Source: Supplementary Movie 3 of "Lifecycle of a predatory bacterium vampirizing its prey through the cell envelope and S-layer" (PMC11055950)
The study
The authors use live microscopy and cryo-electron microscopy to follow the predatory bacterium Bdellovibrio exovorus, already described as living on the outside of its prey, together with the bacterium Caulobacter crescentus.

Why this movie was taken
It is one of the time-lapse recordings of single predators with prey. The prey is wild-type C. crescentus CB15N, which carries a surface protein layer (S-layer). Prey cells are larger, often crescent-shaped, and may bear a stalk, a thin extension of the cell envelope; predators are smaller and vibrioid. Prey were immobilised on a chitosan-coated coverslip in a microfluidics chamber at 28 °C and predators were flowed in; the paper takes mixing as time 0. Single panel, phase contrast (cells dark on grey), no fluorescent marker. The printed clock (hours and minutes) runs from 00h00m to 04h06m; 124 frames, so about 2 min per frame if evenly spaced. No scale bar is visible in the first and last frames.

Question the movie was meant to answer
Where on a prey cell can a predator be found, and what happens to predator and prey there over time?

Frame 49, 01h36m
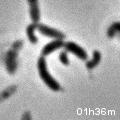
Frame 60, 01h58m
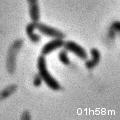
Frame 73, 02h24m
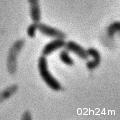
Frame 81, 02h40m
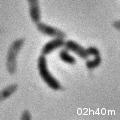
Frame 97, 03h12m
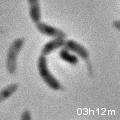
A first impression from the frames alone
Prey empties unevenly, palest at the predator-contacted end, which may identify the host. Seen: the stalked prey pales first at its stalked pole and ends with a dense remnant at the opposite pole. The middle prey becomes palest at the end by the junction and keeps density farther away. Inference: if depletion begins at the feeding site, the stalk predator fed on the stalked prey and the junction predator on the middle prey, resolving the host ambiguity. A gradient lasting tens of minutes is odd because small cytoplasmic molecules mix within seconds, so the remaining mass is probably immobile (nucleoid, ribosomes, aggregates) or held behind a barrier. The upright prey is a counterexample, keeping density near its former predator.

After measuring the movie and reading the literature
Eaten bacteria fade unevenly, leaving dark patches
Bacteria drained from outside by a predator do not fade evenly, but in the few cells filmed the palest end did not reliably mark where the predator was attached.

The key test came out against the finding's inference: the palest end was the predator's end in only 1 of 4 end-contacted prey. The tests that would show what the dark patches are (DNA, ribosome or granule markers, and a focal stack) cannot be run on these movies.

What is seen. The stalked prey empties from its stalked pole. The same density is crossed at frame 50 there, about 70 mid-cell and 91 at the far end, and 43% of the starting density remains at the stalk end against 70% at the other. This persists after all predators have gone. Early clipping to black hides the true start.

The middle prey does not show the claimed gradient. Its two ends keep equal shares (56% each), around a central dark spot that was its darkest place from the first frame. It fades together with the lower arm beyond a constriction, so I infer one dividing cell. A lag of a few frames away from the junction is weak support for feeding there. The upright prey is a counterexample, and so is the oblique prey, which is palest far from the predator they shared. These two count as one event.

In Movie 2, 3 of 3 prey leave uneven ghosts. One has its remnant beside the former contact and two were contacted mid-body.

The best account is digestion in place with residue that stays where the prey kept it. In 5 of 9 prey the final dark peak is close to one present at the start, and the paper's ghosts remain patchy once soluble mCherry is lost. But 4 of 9 do not fit, including the stalked prey, and a starting peak may only mark the thickest part of the cell. PHB granules, seen by cryo-EM, are a candidate and no more.

One detail is unexplained, in one cell. The stalked prey goes on fading for 44 min after its predator's offspring leave, at -27 grey levels per hour, while 5 of 5 comparable ghosts stay between -5 and +7. Leak, leftover enzymes or the junction predator could each do this. It makes host identity more ambiguous.

The paper shows uneven ghosts without remark (Figs 1, 2a, 4, Supplementary Fig. 3) and draws even fading in its model. Sulfur granules left in Vampirococcus ghosts are a known parallel. What is new here is small: measured profiles in nine prey from two movies.

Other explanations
1. Depletion starts at the feeding site, so the palest end names the host (first reader): about 15% as a general rule. FOR: the stalked prey's front; 50% times of about frames 84-90 in the middle prey and 87-92 in the lower arm; early onset at the upright prey's junction end (50% at frames 38-42 against about 44-58 elsewhere); in Supplementary Fig. 3c mCherry looks dimmer in the compartment nearer the predator (by eye). AGAINST: final pattern fits 1 of 4 end-contacted prey, with 2 opposite (one event) and 1 equal; Movie 2 bottom-left opposite. The test over many single-predator prey that the claim needs cannot be run on these movies.

2. Cell shape or thickness: phase density falls in proportion and the thickest part stays darkest, about 20%. FOR: peaks present at the start in 5 of 9; Movie 2 prey keep nearly equal shares at both ends (0.40/0.41, 0.39/0.44, 0.35/0.40). AGAINST: unequal shares in stalked (0.70/0.43), oblique (0.71/0.48) and upright (0.50/0.66) are already normalised to the start, although early clipping weakens this for the stalked prey.

3. Optical artefact (tilt, halo, clipping), about 10%. AGAINST: persists with no predator present; flat control ghosts.

Separate point, late fading of the stalked prey (1 cell): a slow leak, leftover enzymes, or the junction predator also feeding on it. Not separable here. FOR the shared-predator reading: fading runs in step with middle and lower prey and slows towards the end of the junction predator's stay. AGAINST: a single feeding junction is described.

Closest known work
Nearest: PMC11055950 (source, opened). Same organisms, same fading, patchy ghosts visible in Figs 1, 2a, 4 and Supplementary Fig. 3. What is left as new: measured profiles along the cell, the comparison with contact site (1 of 4), and one prey that fades after its predator leaves.

PMC8080830 (Vampirococcus lugosii, passages opened): an external predator leaves ghosts in which only sulfur granules persist. Same kind of leftover; different predator, prey and granule, no time course.

Not opened (abstracts only): PMC3556143 (PHB granules attached to the nucleoid in Ralstonia); PMC10225642 and PMC10482364 (reviews of B. bacteriovorus, which feeds inside prey).

Seven searches returned no paper mapping prey density along the cell in external predation; this is a limited search.

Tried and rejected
Rejected as main cause: global brightness or focus change (control ghosts nearly flat); predator halo (about 4 grey levels); drift (under 1 px). Growth timing does not name the host: the junction predator's dark mass rose 1.7-fold by frame 73, before the middle prey dropped much, but Movie 2 predators also grow before their prey pales. Order of pallor before frame 49 discarded in the stalked prey because of clipping. My own reading that remnants always stay put was narrowed to 5 of 9 after measuring peaks. Middle-prey end gradient rejected (0.56 against 0.56). The oblique and left ghosts drift up after emptying (+7 and +3 per hour), so changes of this size are not interpreted. Post-release windows of middle and lower prey are too short to use (error 6-8 per hour).

